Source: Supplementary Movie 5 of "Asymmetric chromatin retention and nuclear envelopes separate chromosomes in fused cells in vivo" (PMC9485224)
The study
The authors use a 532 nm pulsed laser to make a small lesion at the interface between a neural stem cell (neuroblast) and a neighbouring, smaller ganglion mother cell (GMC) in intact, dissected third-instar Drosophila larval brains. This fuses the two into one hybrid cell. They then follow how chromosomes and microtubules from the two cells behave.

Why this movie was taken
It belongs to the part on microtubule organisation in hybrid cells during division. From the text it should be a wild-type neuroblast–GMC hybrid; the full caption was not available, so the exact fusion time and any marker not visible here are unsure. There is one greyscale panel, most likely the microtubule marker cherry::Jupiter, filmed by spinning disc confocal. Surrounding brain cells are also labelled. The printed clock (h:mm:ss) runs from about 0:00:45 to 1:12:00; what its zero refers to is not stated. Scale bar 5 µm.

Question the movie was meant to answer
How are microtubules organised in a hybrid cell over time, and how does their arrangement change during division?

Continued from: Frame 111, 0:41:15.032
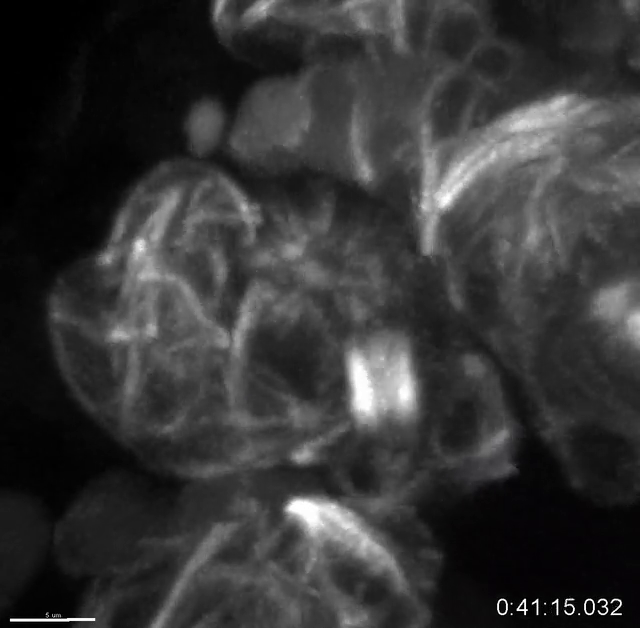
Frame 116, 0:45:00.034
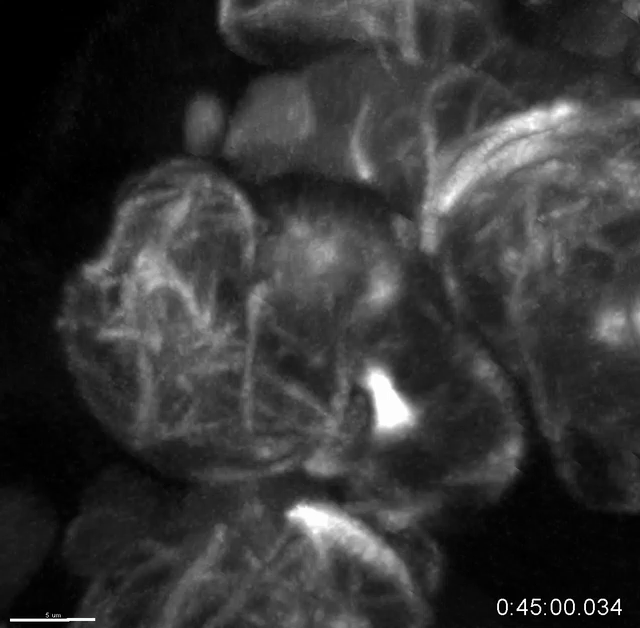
The hybrid's contractile ring is probably squeezing its central spindle toward one midbody, so a single cytokinesis is nearing closure. The barrel, with its two bright bands, pinches into an hourglass by 42:00–42:45, and its waist narrows from about 4 to about 2 µm by 45:00 as its length drops to roughly 4 µm. It ends as a solid, intensely Jupiter-positive wedge, tilted some 20–25°, as expected when the ring crowds antiparallel fibres. Whatever the bands came from, they are now one bundle. Microtubules from neighbouring compartments grow along its outer flank, supporting ingression, but abscission is not shown.

In the larger daughter, short fibres briefly radiate from the apical pole around 42:00–42:45, then give way to diffuse signal with two persistent foci about 4 µm apart by 44:15–45:00. The lateral one lies on the side where the GMC spindle's lateral pole was last seen, but the interval between shows no trackable focus. They may be centrosomes inherited from the neuroblast and GMC, or one neuroblast pair disengaging early. The small rimmed dark area beyond the barrel is no longer distinct, so my reforming-nucleus reading weakens; a broader dark compartment there could be the smaller daughter or a neighbour.

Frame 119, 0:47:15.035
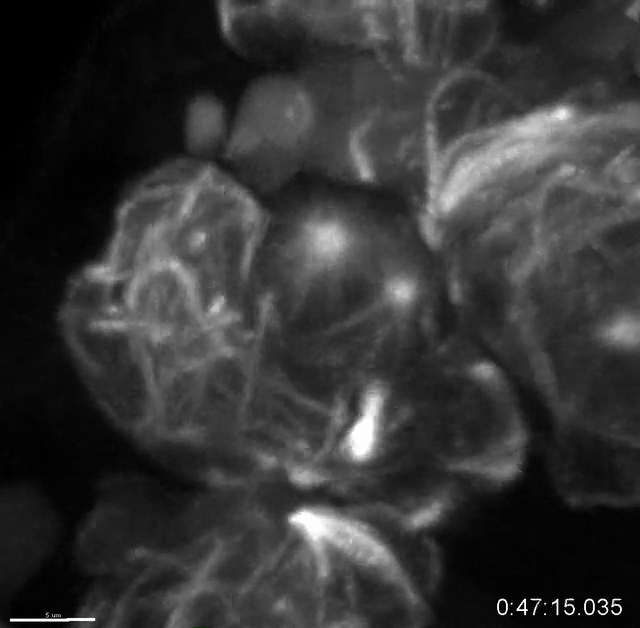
The hybrid's central spindle is maturing into a midbody, while the larger daughter rebuilds an interphase array around two active centrosomes. The Jupiter-rich wedge thins to a rod about 4.5 µm long and 1–1.5 µm wide, still broader at one end. It also swings by roughly 35–40°, probably because the daughters shift around a now flexible bridge. Continuous signal gives no sign of abscission.

The two foci in the larger daughter sharpen, mostly by 46:30, and separate steadily from about 4.3 to 5.5 µm. The lateral one now sends a fibre several micrometres inward, past a dark area that may be the reforming nucleus; this supports their being real centrosomes. Neuroblasts normally silence one centrosome after division, so two asters could reflect inheritance from both partners, or silencing that has not yet occurred.

A bright spot grows at the margin of the dark compartment beside the midbody, possibly an organiser in the smaller daughter, though that compartment's identity remains uncertain.

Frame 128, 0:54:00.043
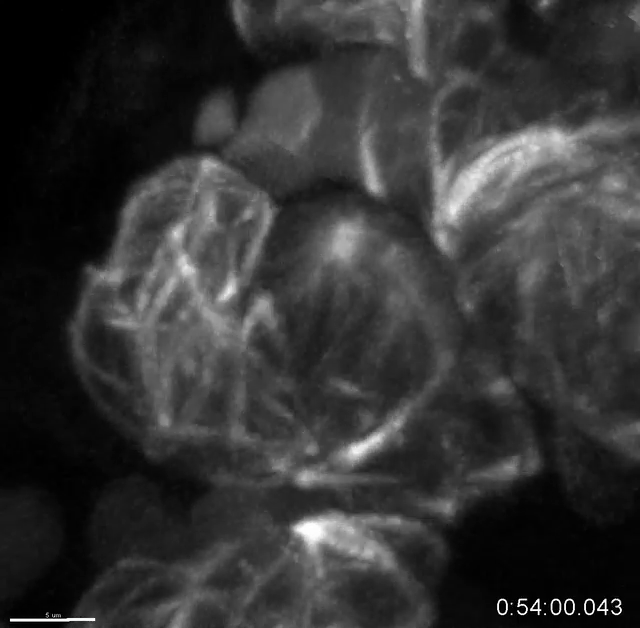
The hybrid's larger daughter is settling into a neuroblast-like interphase, keeping one centrosome active and probably silencing the other. The lateral focus weakens from 48:45 to 51:45 and is no longer distinct by 53:15, while the apical one persists, peaking near 49:00 and then dimming modestly. In normal neuroblasts the daughter-centriole centrosome stays active through Centrobin and Polo, while the mother centrosome lowers Polo, sheds its nucleating activity and moves away in early interphase (PMC7433902). The loss seen here matches that timing, but does not reveal parentage: a GMC centrosome could be silenced in the same cytoplasm, or the focus could have left the plane. Apical fibres lengthen and multiply around the dark, probably nuclear, area, as an interphase basket would.

The midbody-associated rod swings another 35–40°, mostly by 48:45, then thins and dims, becoming by 54:00 continuous with a curved bundle along the cortex. Its remnants are probably disassembling or joining cortical microtubules; abscission remains unproven. The suspected organiser in the smaller daughter fades, weakening that reading.

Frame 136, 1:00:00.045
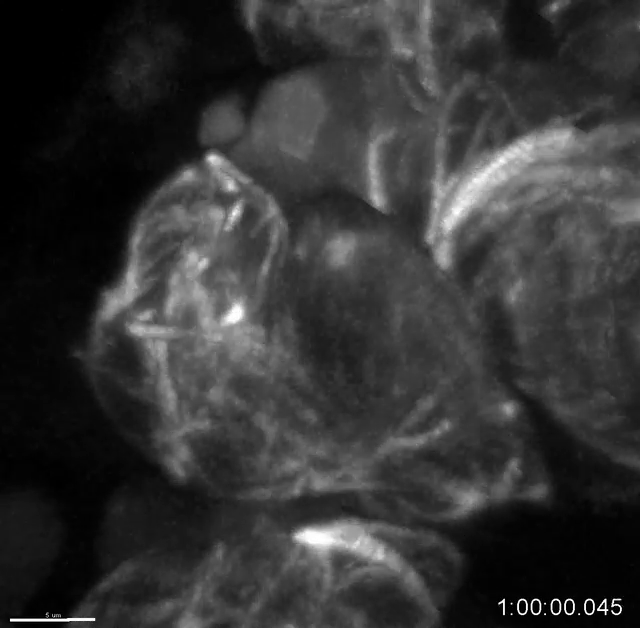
The hybrid's larger daughter stays in interphase with one apical organiser, while the fibres around its probable nucleus lose definition. The aster remains about 3 µm beneath the apical cortex, and no lateral focus returns, which supports a single active centrosome without revealing which parent supplied it. Fibres still fan from it past the probable nucleus until about 57:00, then blur into diffuse Jupiter signal. The aster itself dims only slightly, by about 15% with fluctuations of similar size, so a real fall in nucleation is not established; microtubule turnover or release from the aster could explain the blurring. The large neighbour's thick bundles stay bright, arguing against general bleaching, but the flank compartments also change, so a focal shift remains possible.

The curved bundle left near the midbody splays into two strands by 56:15, then thins into short fibres, favouring disassembly over a lasting cortical bundle; abscission remains unproven. In the flank compartment, an elongated bundle end condenses into a compact bright spot, possibly a centrosome or midbody remnant. The suspected organiser near the smaller daughter is distinct again, so its earlier fading was not a lasting loss.

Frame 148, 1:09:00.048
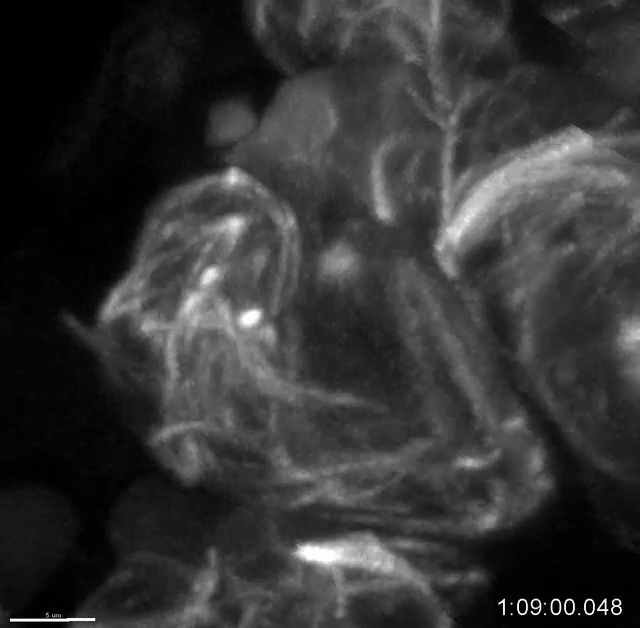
The hybrid's larger daughter stays in interphase and rebuilds a microtubule basket around its probable nucleus. From about 1:03 Jupiter signal gathers along the side facing the large neighbour, resolving by 1:06–1:09 into one or two long bundles roughly 10 µm in length. Straighter fibres appear at the basal side, and another strand extends inward from the flank side. Polymerisation and crosslinking probably drive this, so the diffuse state at 1:00 was not continuing array loss. The single apical aster persists without obvious fibres and the new bundles do not visibly begin there, so some may be non-centrosomal; no second organiser returns.

Near the former midbody, one strand fades or merges with the lateral array, while the other shortens from about 4.5 to 2.5 µm into a compact, bright segment. This qualifies my simple disassembly reading: it may be a midbody remnant. The flank compartment reorganises abruptly at 1:09, so focus may contribute there. A focus brightening in the large neighbour could be a maturing centrosome.

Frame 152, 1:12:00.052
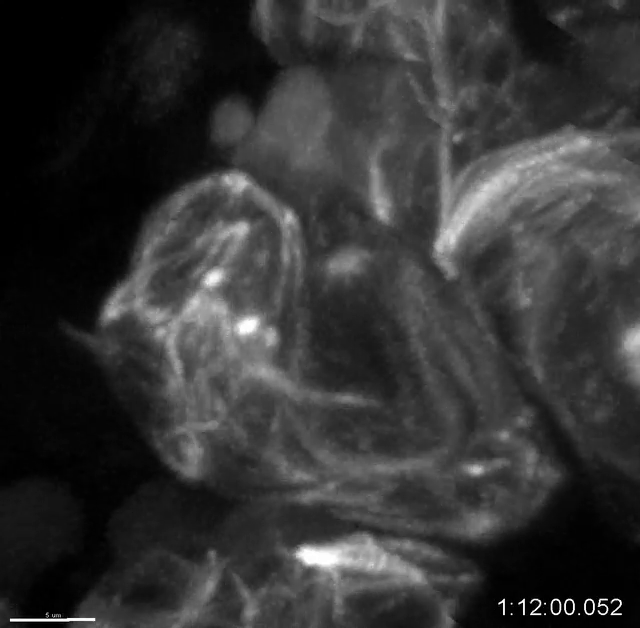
The hybrid's larger daughter stays in interphase and closes its microtubule basket around the probable nucleus. Bundles on the side facing the large neighbour loosen into several parallel strands. By 1:11-1:12 the innermost strands bend at the basal corner and run into the basal fibres, which change from straight to gently curved. Polymerising microtubules probably follow the nuclear surface and become crosslinked there. The single apical aster persists, still without obvious fibres joining it to the basket, so non-centrosomal growth remains possible. No second organiser returns, and nothing suggests a new mitosis.

The bright segment near the former midbody persists as a compact spot with a short tail, which fits a stable midbody remnant better than simple disassembly, though a centrosome is not excluded. The flank compartment keeps its two bright foci while its finer fibres rearrange, so its reorganisation at 1:09 was not a momentary focus change. The movie thus ends with the larger daughter holding one interphase array; how many nuclei it holds cannot be seen.

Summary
The opening card identifies this cell as a wild-type neuroblast–GMC hybrid with 'II'-type spindles; the moment of fusion is not visible. At 0:45 the cell is in interphase, with one weak organiser and bundles around its flanks. The neuroblast's two asters mature from about 10 min and are over 5 µm apart by 18:45, while flank bundles disassemble. A spot at the base of a small compartment brightens from about 12:00, resolves into two foci by 18:45 and moves into the hybrid as the GMC's centrosome pair. The neuroblast's pair builds a spindle from 23:15; the GMC's array fills with microtubules by 27:45. The GMC spindle then swings until it lies parallel to the neuroblast's at 30:45. One pair of poles closes to a blunt end by 35:15, while the GMC's other pole stays on the flank until it fades. The aligned spindles elongate around 36:00, and the central region compacts into one midbody-like rod by 47:15, consistent with one asymmetric cytokinesis. The larger daughter then loses one of two foci by 53:15 and rebuilds an interphase basket by 1:12:00.

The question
The movie answers this partly. Microtubules appear first as interphase bundles, then as two separate centrosomal arrays, the GMC's lagging the neuroblast's by about four minutes in filling with microtubules. They form two spindles (27:45–28:30) that align side by side (30:45) and come to look like one (35:15), followed by one compacting central spindle (39:45–45:00) and one interphase array (1:12:00). The alignment is the clearest part. Closure of the cleft does not prove that fibres or chromosomes mixed: in bovine zygotes, aligned dual spindles also appear fused at metaphase (PMC8563290). Envelope breakdown and chromosome sharing cannot be established without envelope and chromatin markers, and this is one cell.

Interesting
First, the GMC's array fills later despite apparently shared cytoplasm. Local nuclear or centrosomal control may set mitotic timing, or mixing may be incomplete. Anaphase also comes about 13 minutes after the neuroblast's spindle begins, against 6–7 minutes in the study's unfused control, so late GMC chromosomes may delay it through the spindle checkpoint. Confidence is moderate for the lag and low for the delay, with one cell each; cyclin B and lamin reporters and checkpoint mutants would test both.

Second, the GMC spindle rotates until it is parallel to the neuroblast's, within about 2 minutes, yet only one end's poles come together. Crosslinking motors may align neighbouring spindles without fusing them, which could let each keep its own chromosomes. Confidence is fairly high for alignment and low for mechanism or separateness; centromere and centrosome markers, with Ncd, kinesin-5 or dynein disruption, would test it.

Third, the larger daughter shows two foci at 45:00 but only one apical organiser after 53:15. The neuroblast's normal silencing of its mother centrosome may survive fusion, or a GMC centrosome may be silenced; the lateral focus lies on the side of the GMC's last visible pole, without a continuous track. Confidence is low, because the lost focus could have left the plane; Centrobin labelling, photoconverted parental centrosomes and full-depth imaging would distinguish these.

